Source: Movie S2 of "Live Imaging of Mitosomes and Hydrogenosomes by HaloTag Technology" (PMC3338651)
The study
The authors fuse HaloTag, a protein tag that covalently binds a fluorescent ligand, to organelle proteins in two anaerobic parasitic protists, Giardia intestinalis and Trichomonas vaginalis, and test it as a tool for imaging mitochondria-related organelles in live cells.

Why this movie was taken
It is the Nomarski differential contrast (transmitted light) companion of Movie S1, the fluorescence movie of the same field. The cells are G. intestinalis (strain WB) expressing the mitosomal protein IscU fused to HaloTag, incubated with the red TMR-Halo ligand, washed, and allowed to attach to the bottom of an optical 96-well plate. This channel is a single greyscale panel and does not show the fluorescent label. Movie S1 was taken at 10 s intervals and is displayed at 2 frames per second; the same interval is likely here but is not stated separately. No clock or scale bar is printed. Species is assigned from the caption and file order.

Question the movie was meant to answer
What do the labelled living cells look like in transmitted light, and how do they behave and move, while the fluorescence is recorded?

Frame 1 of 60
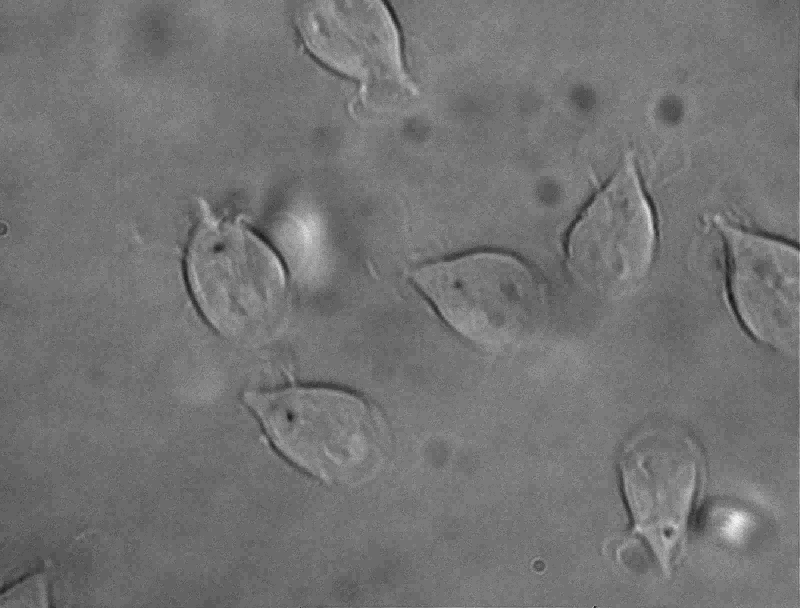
These are *Giardia intestinalis* trophozoites, the flagellated feeding stage that colonises the small intestine, here gripping the plate bottom much as they would grip the gut lining. From other work, each carries two nuclei, four pairs of flagella and a microtubule-based ventral disc that acts as a suction cup, helped by a flexible ventrolateral flange. Energy comes from fermentation and arginine breakdown; the mitosomes make no ATP but build iron-sulfur clusters on the scaffold IscU. HaloTag marks that protein, but mitosomes are far too small to pick out here, where contrast comes from refractive-index gradients. This channel instead tests whether the labelled cells look healthy and stay put.

The cells appear attached and intact: most have the typical teardrop outline, a broad rounded anterior with a thin, sheet-like margin, probably the flange, and a tapering posterior where fine flagella project. Their headings differ, so they settled independently. Several hold one compact, dark body near the tail, perhaps a vacuole or granule; its identity is unproven. Two cells end in a blunt, two-pronged posterior, which might reflect division or simply tail posture, and one carries a rounded protrusion beside its tail. A single frame cannot show whether the flagella are beating.

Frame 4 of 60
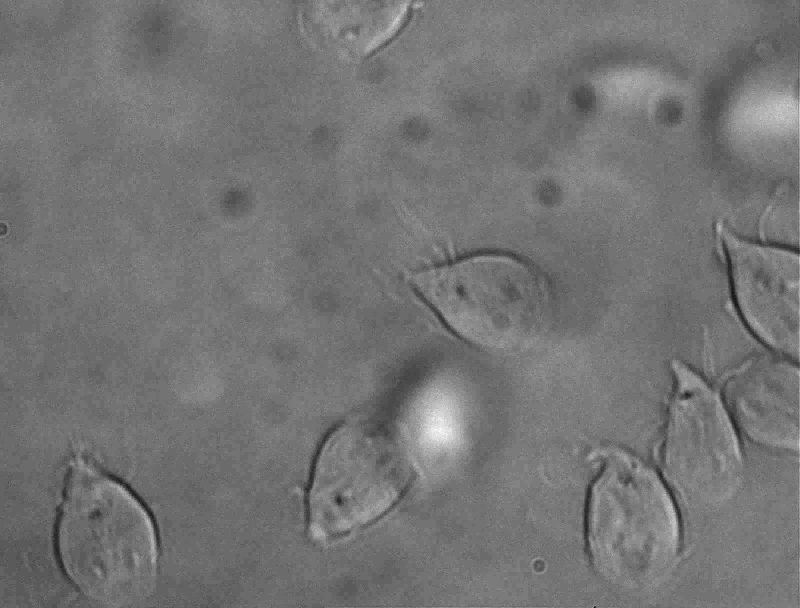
The population is split between firmly attached trophozoites and others that are swimming or skating over the plate. Over probably about 30 s, the central cell and the one at the edge of the field keep their place and heading, so their ventral discs are probably holding. The central cell holds even when another trophozoite overlaps it and then moves on. Its flagella appear in different positions around the tail, so they are still moving while it is anchored; known work attributes swimming and steering to this beating, and its role in keeping the disc attached is debated.

Most other cells are replaced by newcomers between frames, too fast to trace individually. What is probably one cell beside the central one pivots stepwise with little travel, as if circling before a full grip. Bright blurred bodies are probably trophozoites passing above the focal plane. My first note therefore overstated attachment: many cells in contour at the surface were only visiting.

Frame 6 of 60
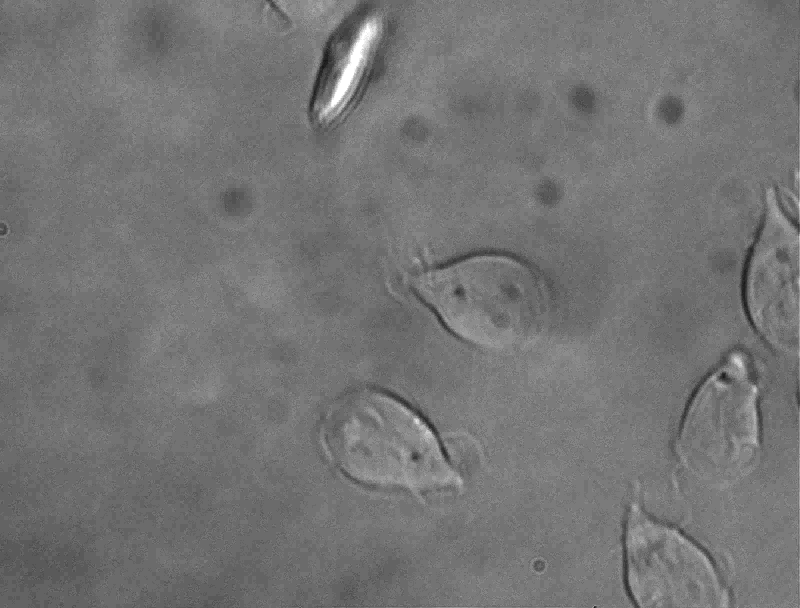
The trophozoites divide more clearly into one that grips, a few that swivel on the plate and others that have let go. The central cell has kept its place and heading over probably 20 s while its flagella keep changing position, so its disc is probably still sealed. The cell beside it turns about 100° with little travel, apparently 70° and then 30°, although extra turns between frames would be missed. A flagellum arcs beside its tail, so uneven flagellar beating is probably rotating a weakly attached body. Another cell seems to curl its tail out of the focal plane, which fits the caudal flexion known in *Giardia*.

A bright, narrow profile is probably a trophozoite seen edge-on: it has rolled off its flat ventral face, so its disc cannot be attached. The lower-left cell has gone. The cell at the field edge is probably the same individual as before: it keeps roughly its place but turns about 20° in the last 10 s, so its grip looks looser than the central cell's rather than lost.

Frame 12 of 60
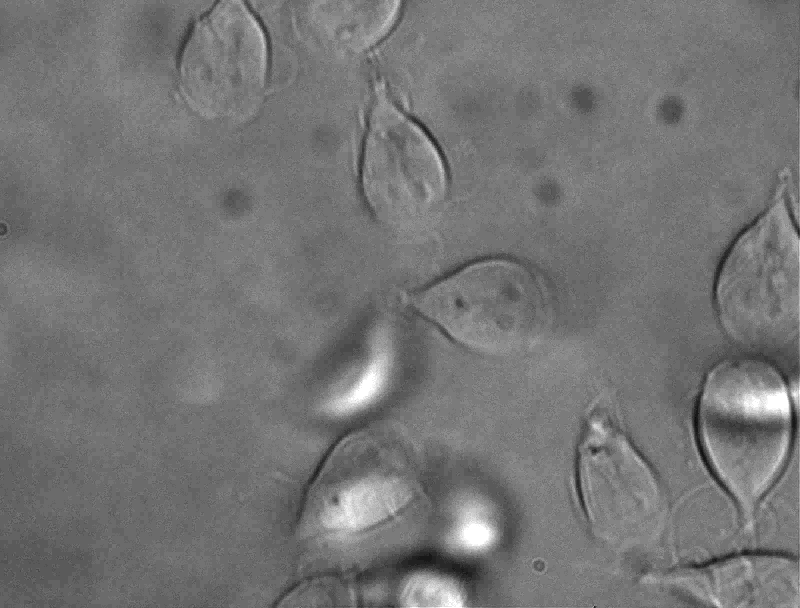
The swivelling trophozoite is still skating under a weak grip rather than settling: over probably about 60 s it turns roughly three-quarters of a circle, always in the same rotational sense, while its centre drifts by less than a body length. Its posterior dark body keeps its place as the tail comes round. The small, same-signed steps make the missed extra turns I warned of less likely. A disc that touches without sealing would let one-sided flagellar thrust spin the body; the disc's spiral asymmetry might bias the direction, but that is a guess.

The central cell stays anchored. Its tail swings only slightly about a steady anterior, where the disc lies, and its flagella shift position.

A new arrival near the field edge realigns tail-down and then holds for about 40 s, so it has probably attached. Its neighbour keeps its heading but shifts back and forth. Defocused bodies now overlie several cells, probably swimmers passing above, without dislodging the anchored ones.

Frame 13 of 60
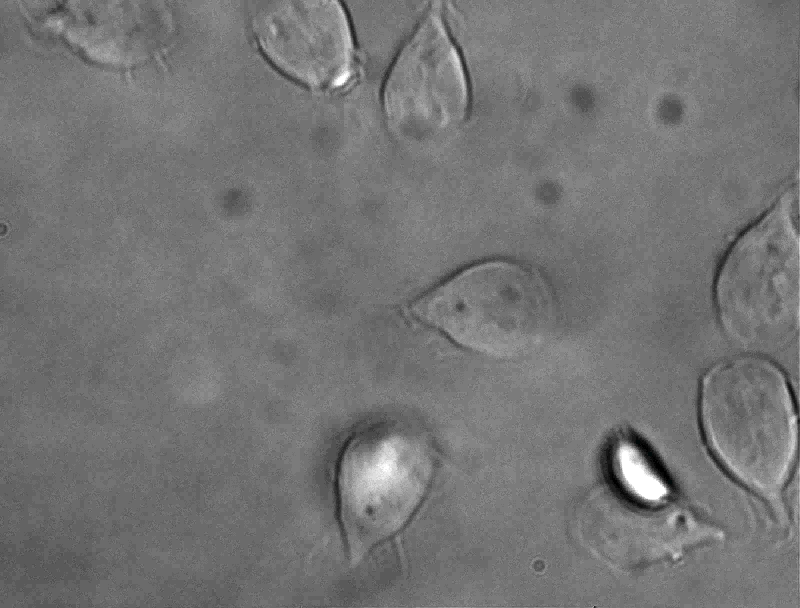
The anchored central trophozoite keeps its grip while traffic around it turns over in probably 10 s. Its body and internal marks stay fixed as only the flagella at its tail change position, and the swimmer that lay beside its tail has gone, so neither beating nor passing cells break the probable disc seal. Two faint, paired areas in its anterior half persist and are probably its two nuclei.

The swivelling cell drifts by less than a body length, its dark body still toward the tail, so its grip remains loose. Its strong shading may mean it is tilted, or that a swimmer lies above.

The tail-down cell near the field edge holds its anterior position while its tail swings sideways. The bright band that crossed it has vanished while its outline is unchanged; the band had run past the cell's margin, so it was probably a swimmer passing above, and the cell underneath stayed attached.

Elsewhere, cells leave or reorient too fast to trace, and a sharply shaded profile, probably a trophozoite seen edge-on, now overlies another.

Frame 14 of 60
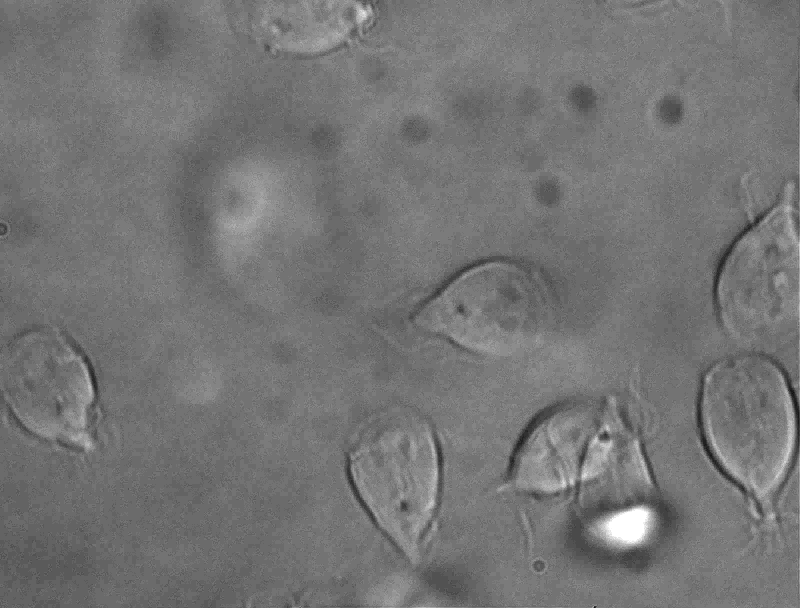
The colony now has at least three holders. The central trophozoite and both cells at the field edge keep their anterior outlines in place over probably 10 s while flagella around their tails change position. In the tail-down edge cell the tail swings back toward the midline without the front moving, as expected of one anchored individual. The disc probably grips anteriorly, leaving the caudal region free to flex.

The swivelling cell turns another 25–30° or so, its tail and posterior dark body coming round together, so it is still not sealed down. Its strong shading has gone and faint lengthwise lines show, probably axonemes. A defocused body now lies beyond its tail, so a swimmer passing overhead may explain that shading better than tilt.

Nearby, two trophozoites overlap, in place of the previous pair. One has a glaring front end but a normally contoured tail, so it is probably tilted steeply with its disc off the plate; similar bright profiles may be tilted cells, not only edge-on ones.

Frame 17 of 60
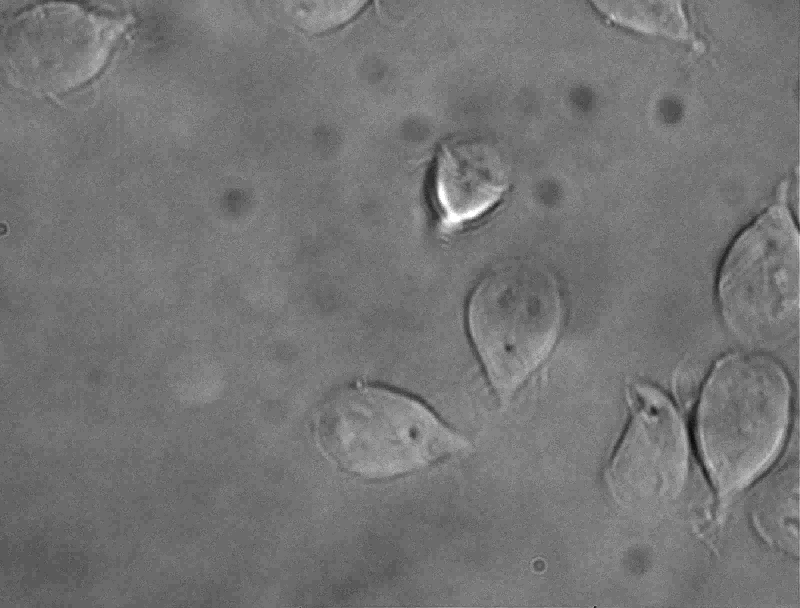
The central trophozoite, the steadiest holder so far, loosens its grip enough to pivot without travelling. Over probably 30 s its tail sweeps about 75°, fast at first (roughly 35° then 30°) and then nearly stopping, while its presumed nuclei stay in place and their pair turns with the body. That is whole-body rotation about the anterior, not tail bending. Because the disc underlies the nuclei, it is probably slipping around its own centre under uneven flagellar thrust, then gripping again; a knock from a passing cell could also have started it. My picture of a steady, locked seal was therefore too rigid.

The swivelling neighbour also turns about 70°, mostly in one step, in the same rotational sense. That agrees with a bias from the asymmetric disc, but two cells cannot establish it.

Both edge cells hold their fronts. The tail-down one swings its tail to the opposite side, again showing anterior attachment with a mobile posterior, as a visitor now lies against it.

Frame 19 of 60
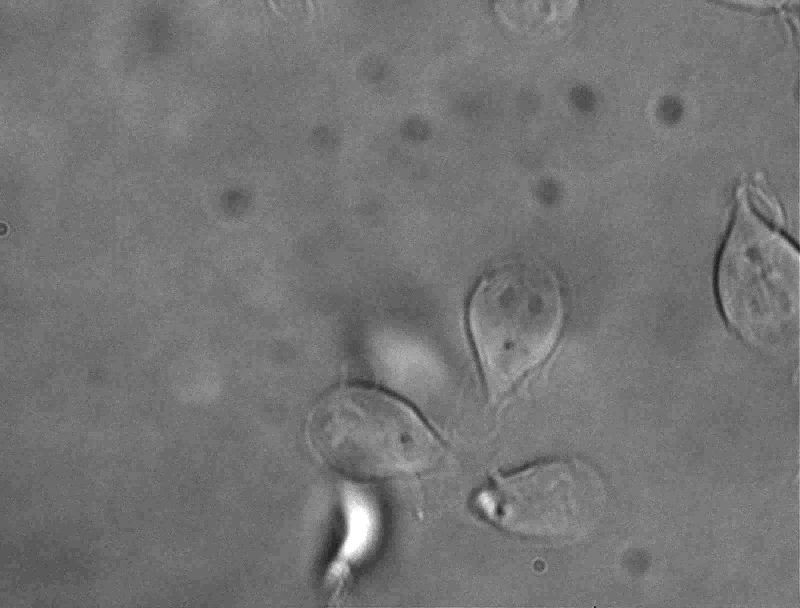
The tail-down trophozoite at the field edge has lost its grip, while three neighbours stay put. It leaves its place within probably 10 s; a steeply tilted cell and another contoured one briefly occupy that area, and either could be it. Both are gone 10 s later, so the hold I called attachment was reversible. Contact with the visitor may have helped dislodge it, but that is a guess.

The central cell has stopped pivoting: its presumed nuclei and dark body are steady while flagella shift at its tail, which fits a disc that slipped and gripped again. The swivelling neighbour keeps its front in place, turning or flexing only slightly. The other edge cell swings its tail sideways about a fixed anterior.

The visitor, judged by its posterior dark body, skates away and turns sharply, by roughly 120° in the second step. Its bright, blunt tail suggests caudal flexion out of the focal plane, perhaps part of steering. Beside the swivelling cell, a curved bright profile with tail flagella is probably a trophozoite swimming edge-on.

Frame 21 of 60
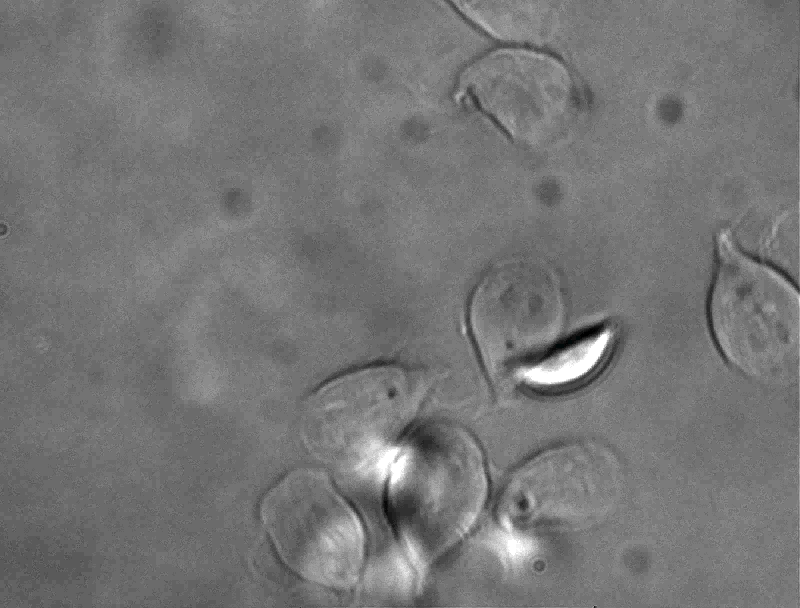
The central trophozoite still grips through fresh crowding. Its dark body and presumed nuclei stay put over probably 20 s, even as another cell comes to lie against its posterior flank. That newcomer is side-on, and its half-moon profile shows the form expected of *Giardia*, a flattened ventral face and a domed back. Its disc faces sideways, so it cannot be gripping the plate.

The swivelling neighbour barely moves at first, a flagellum arcing beside its tail, then turns roughly 40° about its front: stick and slip, as in a loosely held disc. The visitor has stayed rather than leaving, which corrects my impression that it was skating away. It swings about 55° one way and then about 35° back with little travel, so its turning has no fixed rotational bias; changing flagellar thrust is a likelier cause. The compact bright tail is gone, perhaps because it straightened.

The remaining edge cell's tail swings aside and back, but its front and internal marks also slide forward by about a fifth of a body length, so its anterior is not truly fixed.

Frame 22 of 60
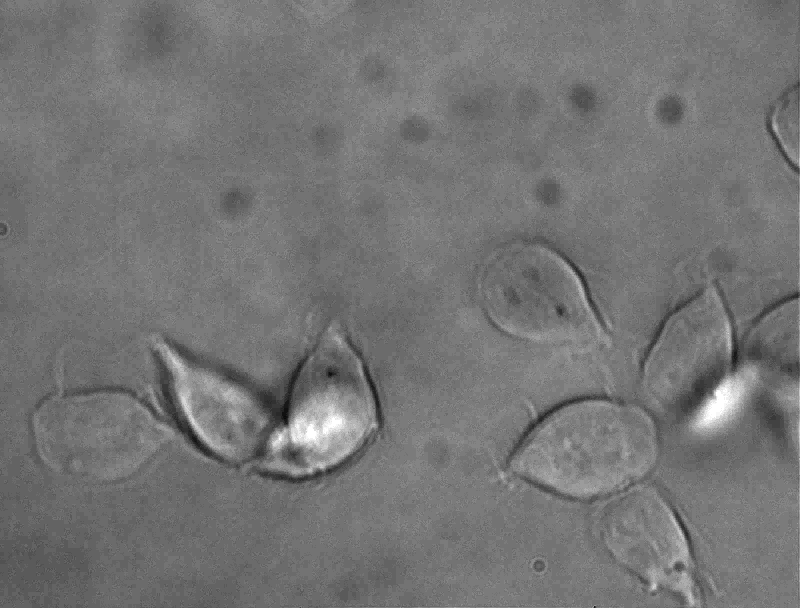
The central trophozoite's disc slips again, so the renewed grip I inferred was only temporary. Over probably 10 s its tail and dark body swing together by about 70°, while the midpoint between its presumed nuclei moves by only a small fraction of a body length. This second pivot about the nuclear region supports a disc that stays against the plate but turns under uneven flagellar thrust. The side-on cell against its flank has gone, so a push as it left could also have triggered the turn.

The swivelling neighbour, identified by its posterior dark body, probably turns about 65° in the same sense. This again fits a shared bias from the asymmetric disc, without proving it. Its glaring front may be partly another cell overlapping it.

The remaining edge cell has lost its place, either skating inward or being replaced. The visitor may have shifted nearly a body length and turned sharply, but could equally be a newcomer. Most other cells have been exchanged, so surface contact is brief for many.

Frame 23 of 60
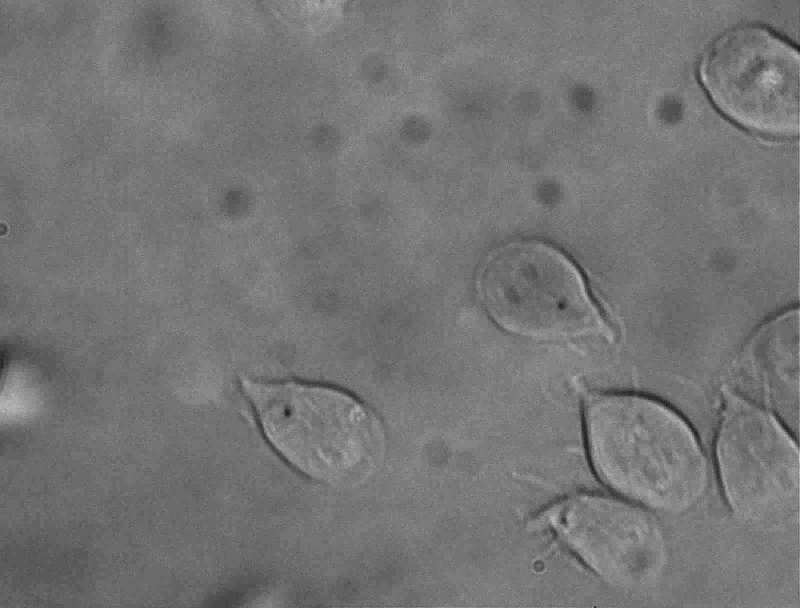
The central trophozoite has gripped again: over probably 10 s its presumed nuclei stay in place and its body keeps the new heading, while flagella shift around its tail. Both pivots have now ended in a hold, which favours a disc that slips briefly and re-engages without leaving the plate.

The swivelling cell, followed by its posterior dark body, turns another 55° or so and shifts by about a quarter of a body length, so its grip remains loose. Its front is now normally contoured and the cell overlapping it has gone, so the earlier glare probably came from that neighbour.

The visitor probably stayed too: a cell with a similar posterior dark body and blunt, flagellated tail lies almost in place but faces nearly the opposite way. A turn of about 145° in one interval would mean little disc resistance, though its direction is unreadable. Beside it, trophozoites have skated or been exchanged, and two cells on the far side have left, so departure still takes seconds.

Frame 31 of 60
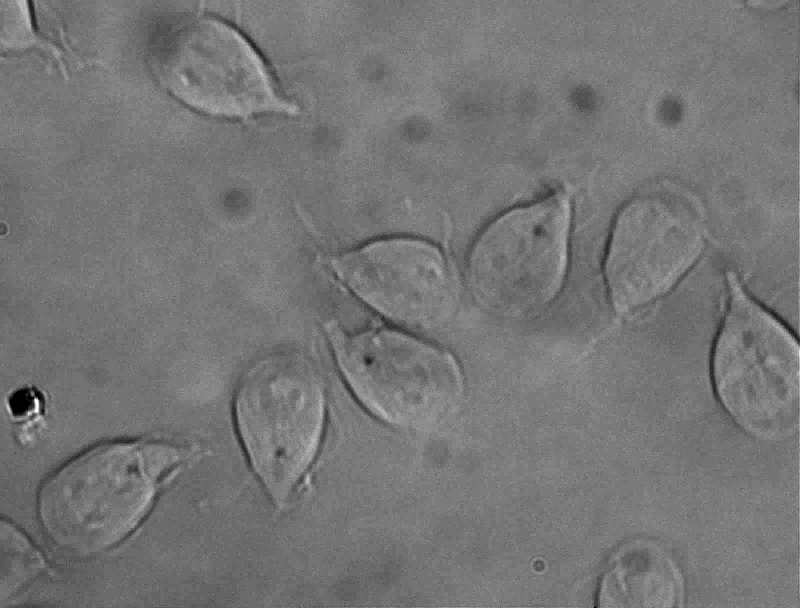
The central trophozoite slips and grips for a third time. It keeps its heading for probably 10 s, then within a single 10 s interval its tail and dark body swing about 65°, in the same sense as its earlier pivots, around a presumed nuclear region that shifts by only about a tenth of a body length. It creeps on by about another 20° and then holds for the last 30 s. Such repeats in one cell, with no loss of contact visible, strengthen the case for a disc that turns while staying on the plate; in other work, skimming *Giardia* keep the disc rim close to the surface while the bare area inside it lifts (PMC3150270).

The swivelling neighbour pauses, then turns through about 165° in the same sense over probably 30 s before swinging back some 50°, so its turning can reverse. Others crowd around it, several with a posterior dark body too, but an irregular bright patch in its anterior half helps to identify it throughout.

The visitor's group has left. The tail-up cell at the field edge holds for about 60 s with small swings. It carries the same pattern of labelled mitosomal spots in the companion fluorescence movie as the earlier edge cell, so it is probably that individual, resettled a short way along the plate.

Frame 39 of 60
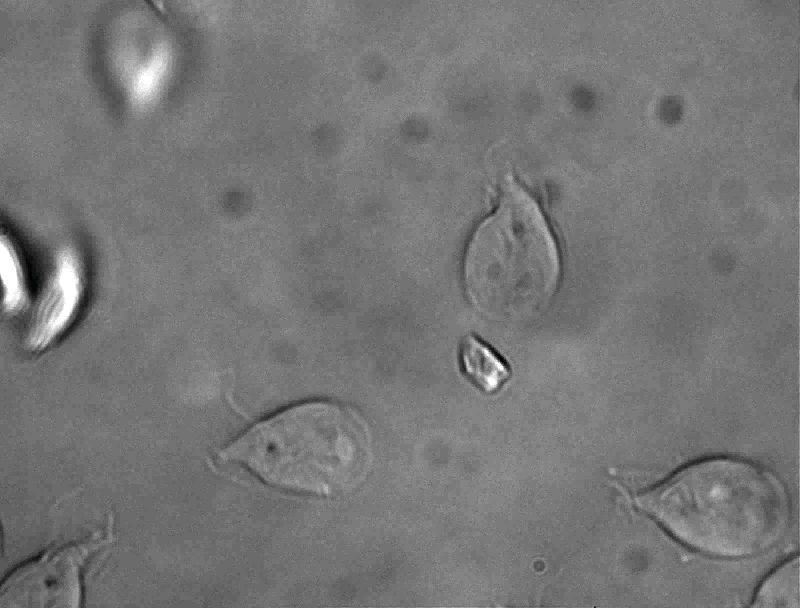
The central trophozoite again holds, slips and regrips, while the cells around it turn over. It keeps its heading for probably 50 s as a defocused swimmer passes its tail, then its tail and dark body swing about 30–35°, most of it within 10 s, in the same sense as every earlier pivot and around presumed nuclei that stay nearly in place. In the latest 10 s it swings back by about 12°, nuclei and tail together, so the disc can slip both ways. A drifting particle lies close to its front afterward, so a knock cannot be excluded.

The neighbour resumes its turn in the usual sense, covering probably three-quarters of a circle over the interval. It and one other cell advance by roughly 20–25° in the same 10 s in which the central cell backs up. A handed bias from disc or flagella remains plausible, but it does not move these cells in step.

The tail-up edge cell let go within about 30 s, after holding again, and by its labelled spots in the companion movie probably skated inward along the plate rather than swimming off, so its attachment was reversible. The crowd has thinned, perhaps by chance. Two glaring crescents are probably trophozoites seen edge-on, their discs off the plate; their lengthwise striations may be microtubule bundles.

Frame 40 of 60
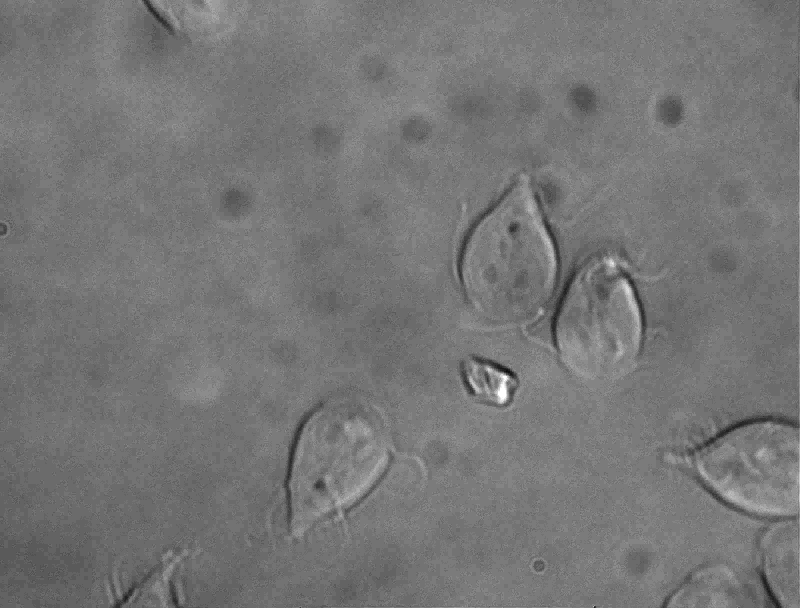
The central trophozoite holds through its whole front half while a neighbour slips around its own grip. Over probably 10 s the central cell's presumed nuclei and dark body barely move; only its tail tip flexes aside as the flagella take new positions, some now curving around its front. The loose particle there has turned and drifted off slightly, perhaps pushed by flagella-driven flow, while the cell stays put, so a lasting grip is more likely than a lack of thrust.

The neighbour behind the particle, recognised by shape and posterior dark body, turns about 60° by the shorter route. Its tail sweeps widely while its front moves little, so its disc is probably still in contact but rotating under flagellar thrust.

A newcomer now lies alongside the central cell, its bright tail perhaps flexed out of plane; one frame cannot show whether it grips. The edge-on crescents have gone, fitting unattached swimmers. One edge cell has probably skated forward about half a body length, though it could have been exchanged.

